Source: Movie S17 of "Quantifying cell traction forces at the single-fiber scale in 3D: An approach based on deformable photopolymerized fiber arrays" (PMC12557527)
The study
The authors use two-photon polymerization to print layers of thin, suspended, deformable hydrogel fibers, place cells on them, and compute the 3D forces cells exert from how far each fiber is deflected from the straight line between its anchored ends.

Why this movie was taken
It tests whether the system can be combined with fast volumetric imaging for a very dynamic cell type. A murine dendritic cell expressing Lifeact-GFP (pink, F-actin) is on a two-layer scaffold of fibers (green, coated with far-red-labelled fibronectin). The two layers run at right angles to each other, one above the other. Fibers are 80 µm long and 10 µm apart within a layer, and are of the low-stiffness type (exposure time 600 µs, 3.5 nN/µm). No drug treatment is mentioned. Single panel, lattice light-sheet microscopy. The printed clock runs from 00:00 to 20:00 (min:s); 81 frames, so about 15 s apart. No scale bar; the fiber spacing can serve as scale.

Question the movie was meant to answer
How do the cell's shape and position change over time on the fibers, and do the fibers change shape or position, and if so where and when?

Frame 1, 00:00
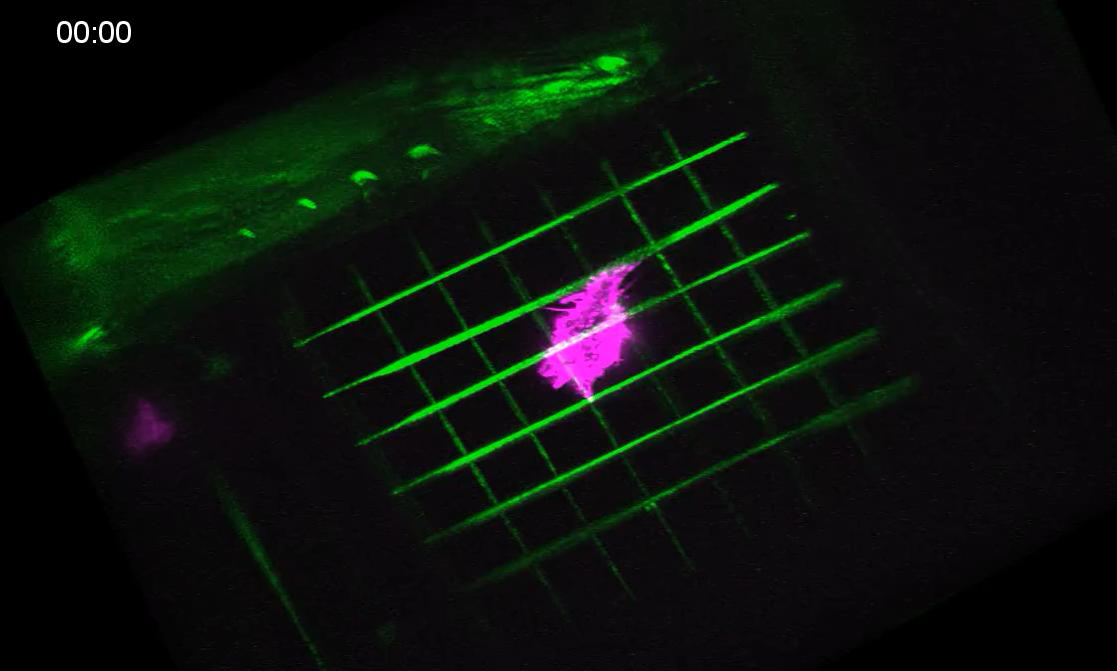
The system is a murine dendritic cell, an immune cell specialised for crawling through tissue, suspended on a scaffold soft enough to yield to its pull. In dendritic cells generally, Arp2/3-driven actin polymerisation pushes out sheets and ruffles, while myosin II contracts the cortex and brings up the rear. These cells can migrate with weak, short-lived adhesions, so their forces on fibronectin-coated fibers may be small and brief. At about 3.5 nN/µm, a micron of deflection would correspond to only a few nanonewtons; the experiment asks whether fast volumetric imaging can catch such deflections as the cell remodels.

The cell is already spread and engaged with several fibers. Its body reaches across two gaps, roughly 20 µm, from one fiber over its neighbour to a third, and it tapers to a point where that third fiber crosses one from the other layer. Lifeact fills most of the cell, and thin, ragged projections at the opposite end suggest active ruffles or filopodia; the direction of travel cannot yet be told. Lifeact and fibronectin overlap along the middle fiber and the crossing one, consistent with contact but not proof of adhesion. The other fibers of this layer look nearly straight, but the one held by the ragged end bows toward the cell by about 1 µm. This would fit an inward pull of 3–4 nN already being exerted there.

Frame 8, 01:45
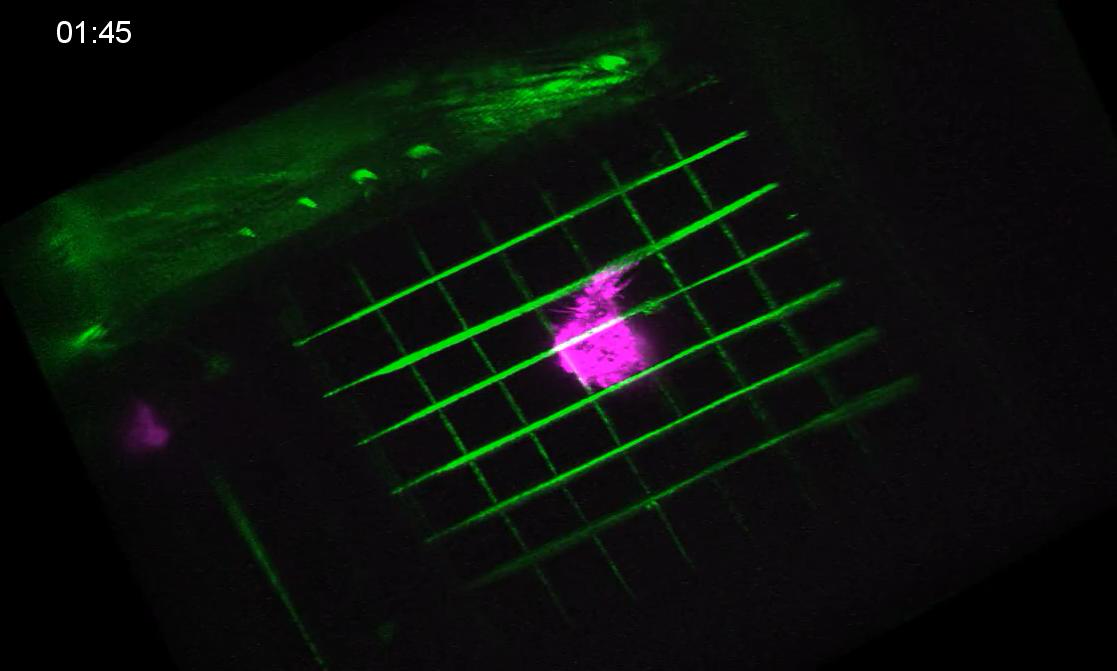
The dendritic cell gives up its pointed attachment and gathers its bulk between the middle fiber and the third one, while keeping its hold on the first. The tapered tip eases off the crossing during the first minute and is gone by 01:15, the lobe beside it follows, and by 01:30 the body is round. Its body has shifted a few microns along the fibers and now broadly reaches the third one. Release of weak adhesions followed by myosin-II-driven cortical contraction would probably explain this speed, although membrane flow into the gap could contribute.

The cell has not let go of the orthogonal fiber that ran to the tip. It drags this fiber sideways by about 0.7 µm in the direction its body shifts, while untouched orthogonal fibers stay put, so traction accompanies the move. The first fiber keeps its inward bow of about 1 µm where the ragged neck and its spiky Lifeact projections reach it, so the neck is probably under tension; net travel remains unclear. On the cell's flank, a fibronectin tuft hops on and off the middle fiber from 00:30, so it is a loose fragment, perhaps coating peeled off by the cell, rather than a distortion of the fiber.

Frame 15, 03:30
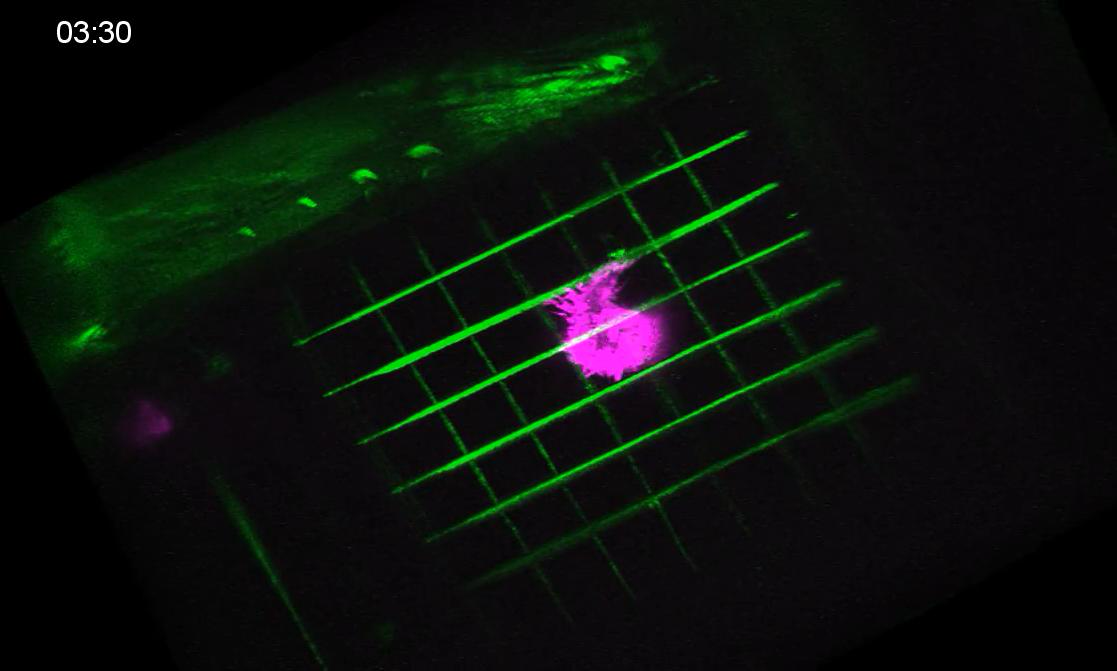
The dendritic cell keeps its bulk near the middle fiber while building up a spiky protrusion at the first. The neck widens as spiky Lifeact projections on its flank reach outward, and by 03:30 it forks into two branches at the first fiber. This favours an active protrusion over a passive tether, probably pushed out by Arp2/3- and formin-driven actin. The body stays round, slides a few microns along the fibers and eases slightly off the third one.

As it slides, the cell hauls the orthogonal fiber under its trailing flank along with it, to about 1.3 µm from its starting position at 03:00. The fiber then stops moving although the body continues, so the attachment may be slipping or the pull has reached its limit. The first fiber, by contrast, relaxes from about 1.1 to 0.8 µm of bow between 03:00 and 03:30, even as the branches spread on it. More contact there therefore does not mean more pull; load seems to be shared between the two fiber layers.

The loose fibronectin fragment leaves the middle fiber by 02:00, crosses the gap beside the neck and passes just beyond the first fiber by 03:30. The cell may be carrying it on a moving, dim membrane fold, though drift is possible.

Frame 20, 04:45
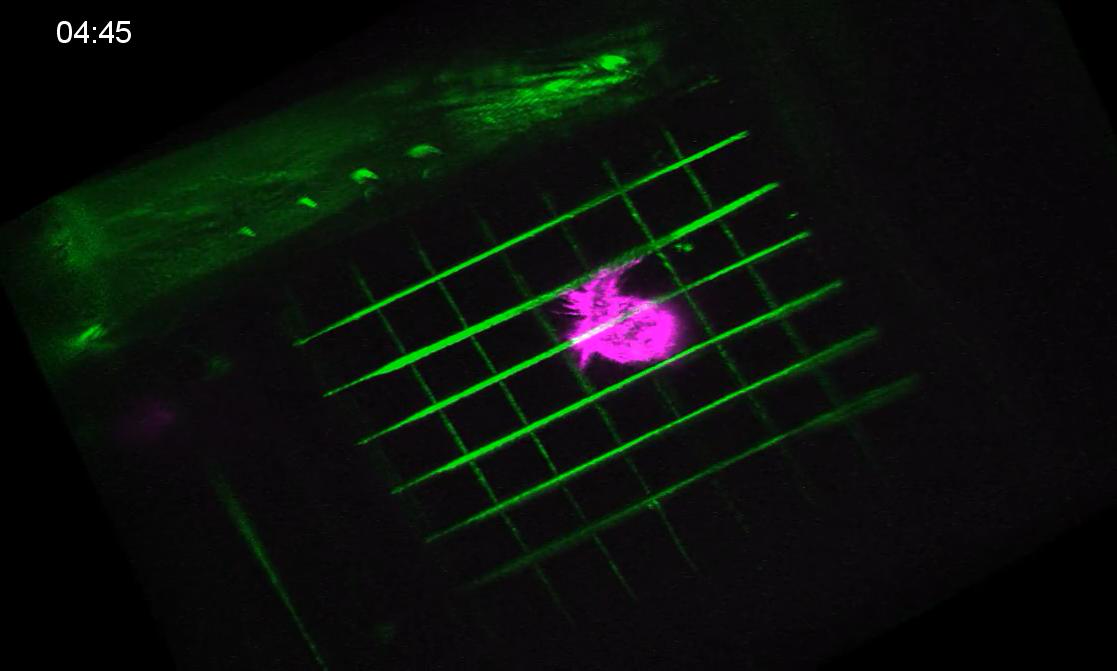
The dendritic cell is now creeping along its fibers, its body shifting about 2 µm away from the spiky flank and becoming slightly elongated that way. The flank's outermost Lifeact tips barely advance as the body moves off, so some spikes may be retraction fibers left on the trailing side, which tempers my earlier reading of purely outward probing. The neck stays on the first fiber, its leading branch thinning along it.

Toward the third fiber, the cell extends a small actin-rich tip at about 04:00–04:15 and then takes it back, suggesting a brief exploratory contact. A second spur is left at the trailing corner, on the orthogonal fiber the cell had been dragging, and could be a lagging attachment.

That orthogonal fiber holds its displacement until 04:15, then springs about half a micron back by 04:45 as the flank thins to the spur. The timing suggests adhesions there are giving way, releasing stored tension and letting the body move on. The first fiber keeps a bow of about 0.8 µm without clear change, so this shift involves unloading rather than a rise in traction. The fibronectin fragment returns to the cell's side of this fiber, then moves ahead, several microns beyond visible Lifeact; a dim membrane veil or free drift could carry it.

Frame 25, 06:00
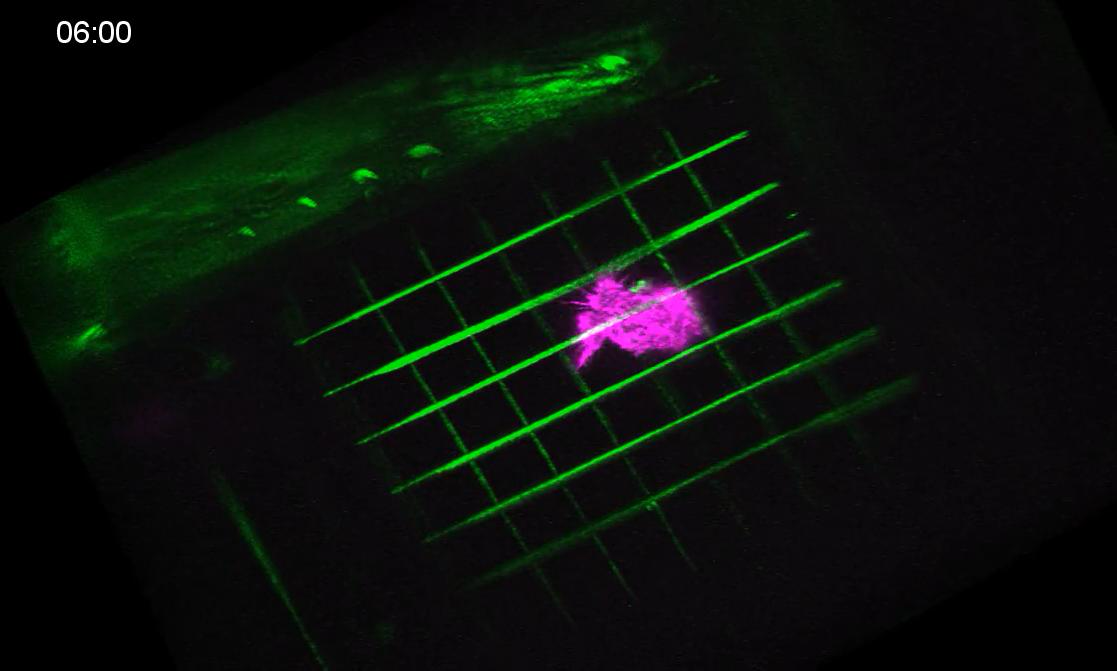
The dendritic cell is trading its grip on the first fiber for advance along the middle one. The leading branch shortens from about 05:15 and is gone by 05:45, and the neck sinks into a broader body, leaving only a ragged edge at the first fiber. Since 04:45 the front has advanced about 3 µm and turned from smooth to ragged, touching the next orthogonal fiber from about 05:15. By 06:00 that fiber is drawn about 0.4 µm back toward the cell, so the front is now pulling as well as pushing. Arp2/3-driven protrusion there is probably outcompeting the lost branch, while myosin II pulls the branch in. The authors' force map of this cell (Movie S18) has its contractility doubling, from about 20 to 40 nN, between 04:45 and 05:30.

The trailing spur stays near its orthogonal fiber as the body moves off, so the cell lengthens; this supports a lagging attachment. The fiber itself finishes recoiling by about 05:45, so the spur now carries little load.

The fibronectin fragment travels back roughly 10 µm as the branch withdraws, and by 06:00 overlaps the cell's edge. That timing favours a tether on a dim membrane veil over free drift, though uptake cannot be judged.

The first fiber does not recoil on branch loss and stays bowed, so that branch probably bore little force and the remaining ragged contacts hold the tension.

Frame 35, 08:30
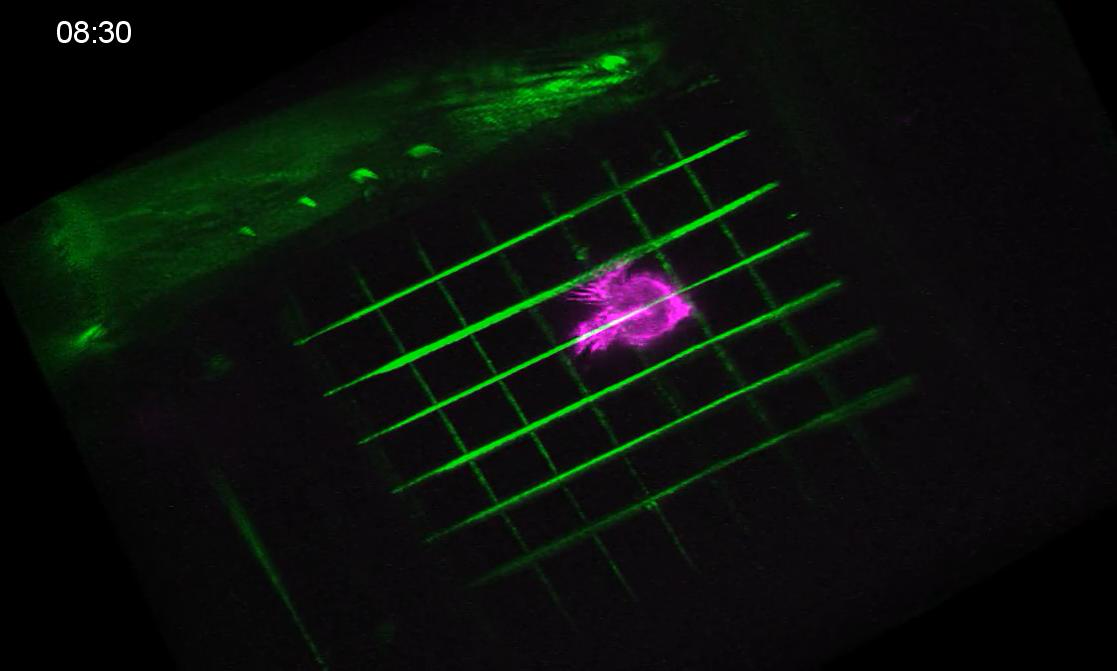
The dendritic cell stalls and contracts into a compact body, and the fibers at its margins show the load. Its front pushes out spikes at about 06:45, pulls them in by 07:15 and ends about a micron behind its 06:00 position. As it pulls back, it bends the orthogonal fiber under it toward the cell, to about 0.9 µm at 07:45, and the fiber is returning by 08:30 as contact narrows to a small point. The front thus grips, pulls and then slips. The authors' force map (Movie S18) puts this cell's highest contractility, about 44 nN, near 07:15.

The footprint also shrinks away from the third fiber. Lifeact now outlines a dimmer, rounded interior, suggesting a cortical actin shell around the nucleus and organelles, probably tightened by myosin II; falling brightness also reveals detail that was previously saturated, so the shell may not be new.

At the rear, long Lifeact spikes run roughly parallel to the fibers, while the old spur gives its orthogonal fiber a slight last tug and releases it by 06:45. A lobe regains the first fiber by 07:15, so withdrawal there was temporary; this fiber stays bowed by about 0.6–0.7 µm.

The fibronectin fragment leaves the cell, crosses beyond the first fiber by 07:15 and returns partway by 08:30. This argues against uptake; a dim veil remains possible, but drift is harder to exclude.

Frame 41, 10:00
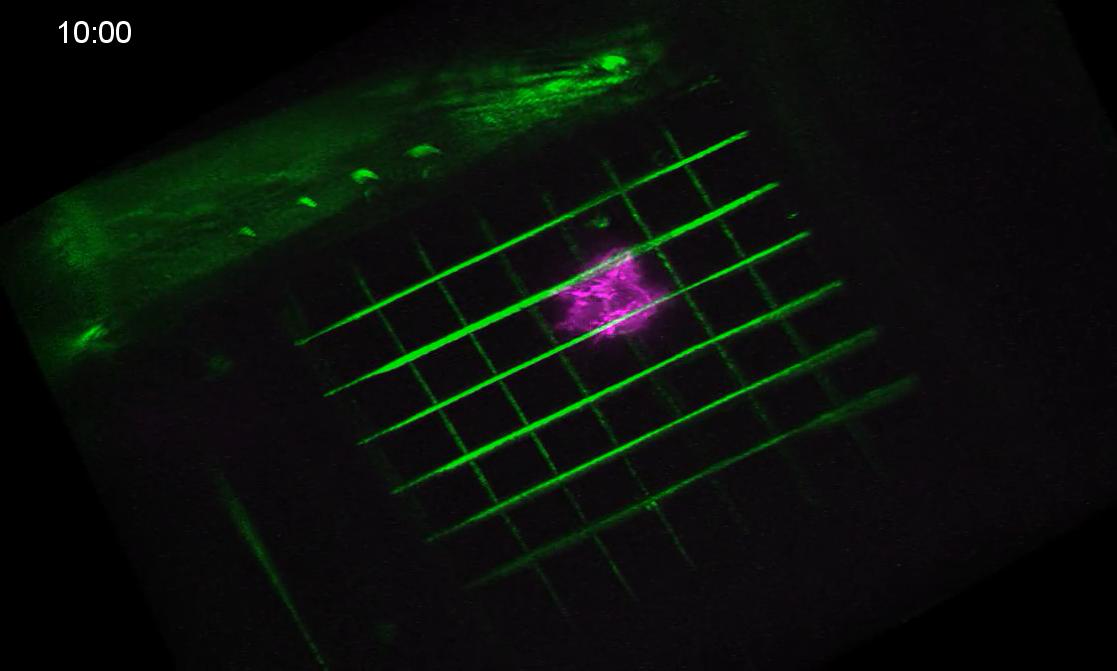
The dendritic cell reverses, giving up its front on the middle fiber and moving its mass toward the first. The front point is gone by about 09:00, and that edge ends 3–4 µm back. The orthogonal fiber it had been pulling springs back to rest by 08:45, just as this contact is lost, so the earlier deflection was real traction from the front. From 09:15, faint Lifeact spreads past the first fiber and reaches farthest at about 09:45; by 10:00 most of it has drawn back, leaving a broad edge along that fiber. Actin assembly has probably shifted to this side while myosin II retracts the old front.

Over the same half minute, 09:15–09:45, the first fiber loses about a third of a micron of its bow, leaving roughly 0.4 µm. With the cell now on both sides of this fiber, its inward pull may be partly balanced or its adhesions renewed. The authors' force map (Movie S18) falls to its minimum here, about 15 nN, so switching front coincides with unloading of the scaffold.

The rounded Lifeact shell gives way to irregular ridges, perhaps ruffles over the cell surface. A long spike from the former rear persists from 09:15 to 09:45 and then disappears, probably a released attachment or a failed probe. With polarity this changeable, my labels of "front" and "trailing side" held only briefly. The fibronectin fragment moves outward with the faint Lifeact but stays there after it withdraws, so transport by the cell remains unproven.

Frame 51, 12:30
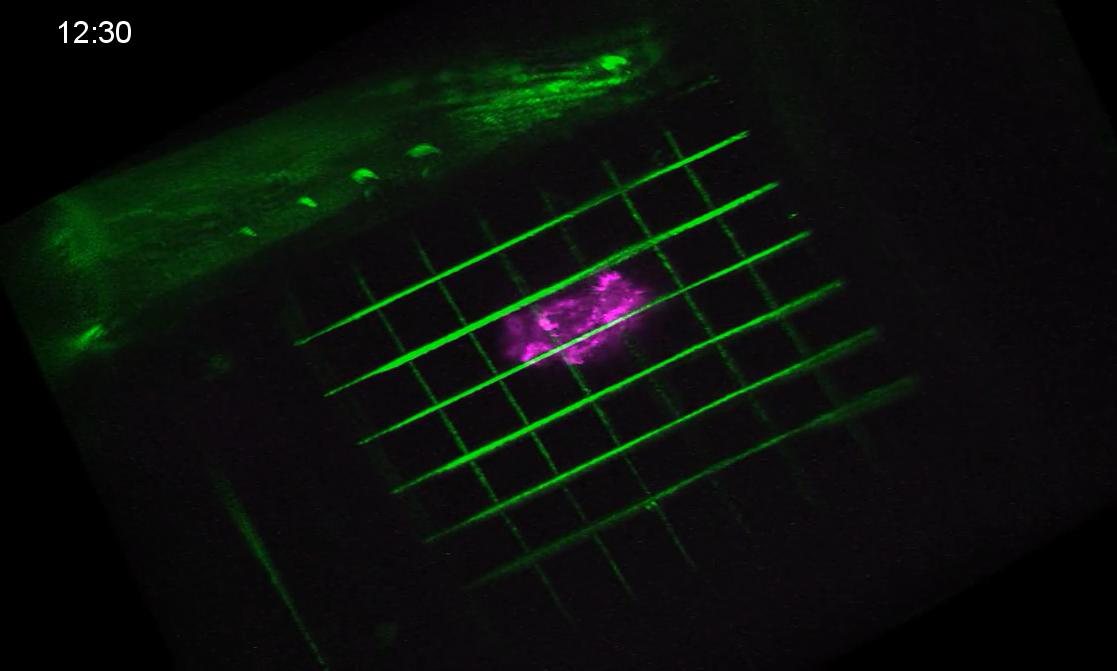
The dendritic cell first compacts, then pours its mass along the fibers in a new direction, ending as an elongated body aligned mostly with the middle fiber. By 10:30 it has withdrawn from beyond the first fiber and rounded up, while a thin spike grows from one end, then disappears by 11:15. Faint Lifeact is by then spreading from the opposite end, which advances roughly 8 µm from its 10:00 position by 12:30 while the old end retreats only about 2 µm, so the cell lengthens. Arp2/3-driven protrusion probably outpaces myosin-II-driven retraction for now.

Spikes touch the first fiber around 11:30–12:00, but by 12:30 the cell has pulled away from it. The fiber's last bow, a few tenths of a micron, fades as these contacts go, and it lies almost straight by 12:30, which ties the bow to the cell. The actin gathers into bright patches, some on the orthogonal fiber it has crossed. That fiber shifts about 0.4 µm back toward the cell body between 12:00 and 12:30, so these patches probably mark a new gripping contact rather than ruffles alone.

The fibronectin fragment moves on to the outermost fiber and fades just past it, without accompanying Lifeact, so free drift now looks likelier than the veil I proposed.

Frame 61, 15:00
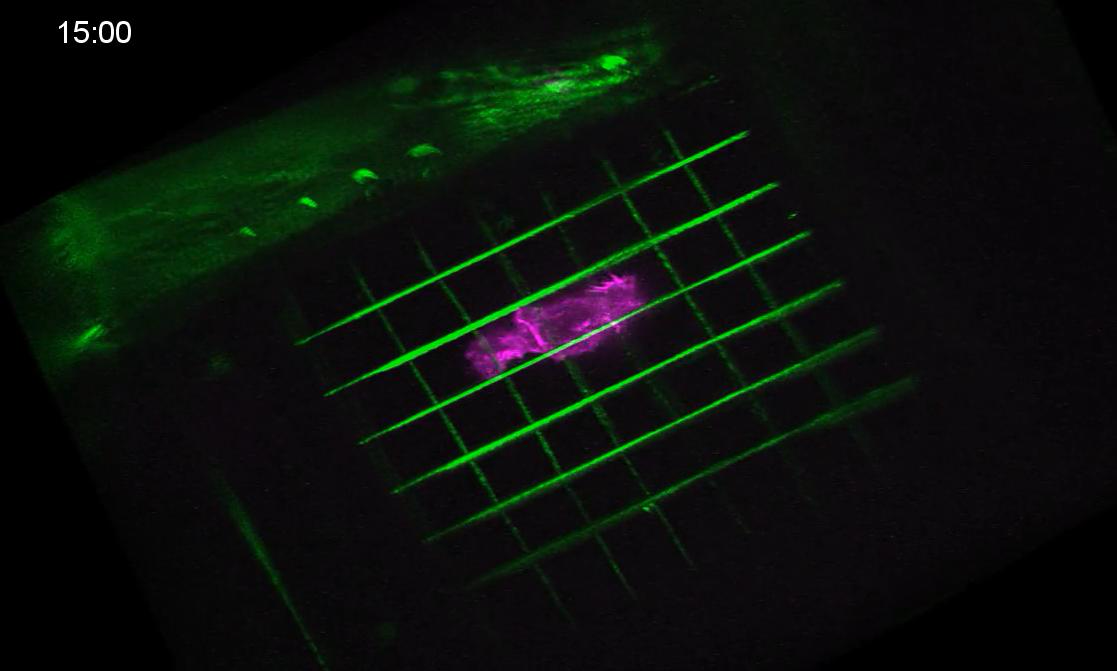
The dendritic cell keeps its new polarity and pushes a second lobe along the fibers, then pulls on what the lobe reaches. Its main body first compacts, while a dim Lifeact lobe emerges ahead of it from about 13:15, carries a single bright spike at 13:30, and broadens by 14:15. This resembles a thin protrusion or bleb later filled with actin, but protrusion partly outside the best-imaged plane would also look dim. By 14:30 the lobe is brighter, with a spiky flank, and has crossed the next orthogonal fiber, a net advance of 5–6 µm by 15:00.

That fiber, motionless until 14:15, is drawn back toward the cell body by about 0.9 µm at 15:00. The orthogonal fiber under the rear half has shifted the opposite way, toward the lobe, by roughly 0.5 µm since 12:30. The cell therefore shortens the distance between fibers at its two ends, as expected of a contractile body anchored front and back, probably through myosin II. The fiber between them, tugged toward the rear until 14:00, relaxes by 15:00.

The former end hardly moves and keeps its Lifeact spikes, perhaps lagging attachments, so the cell stretches to roughly 30 µm. By 15:00 a bright actin band crosses its narrowed waist, close to the middle one of these orthogonal fibers. It could be actin gathering where the cell squeezes past or grips that fiber, a contractile band, or a membrane fold; without a myosin marker these cannot be separated.

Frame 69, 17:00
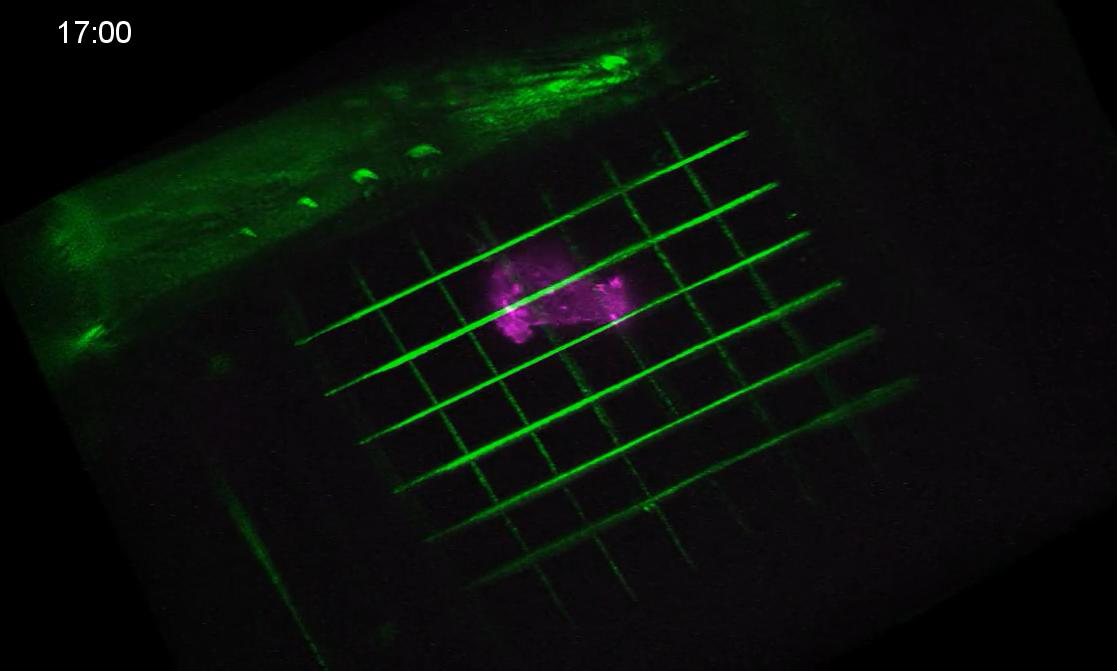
The dendritic cell abandons its advance along the middle fiber and turns sideways. The lobe gained before 15:00 shrinks back several microns and its Lifeact crumples into a bright mass by 15:45. The orthogonal fiber it was pulling stays half-deflected until 15:45 and then snaps fully to rest by 16:00, so the lobe's grip fails within one 15 s step. The actin band at the waist broadens and disperses meanwhile, which favours a transient fold or ruffle over a lasting grip.

From about 15:45, dim Lifeact spreads over the neighbouring fiber toward the scaffold wall, and by 17:00 it nearly spans the next gap. This is probably a thin Arp2/3-driven sheet or veil, or a bleb with little cortical actin yet. At 16:00 the former front forks, and a pointed, actin-rich tip crosses that neighbouring fiber, then rounds off onto it, suggesting a brief foothold. Short tugs on the orthogonal fibers near the old front, of 0.2–0.4 µm at 16:00–16:45, fit such brief adhesions. In the authors' force map (Movie S18), contractility peaks again near 16:30, at about 41 nN.

The opposite end keeps its spikes but retracts a micron or two, and its faint spur along an orthogonal fiber disappears, so the cell shortens to about 25 µm and leaves most of the middle fiber. The two parallel fibers it spans show no visible in-plane bend, so most of the pull seen here acts on the orthogonal layer.

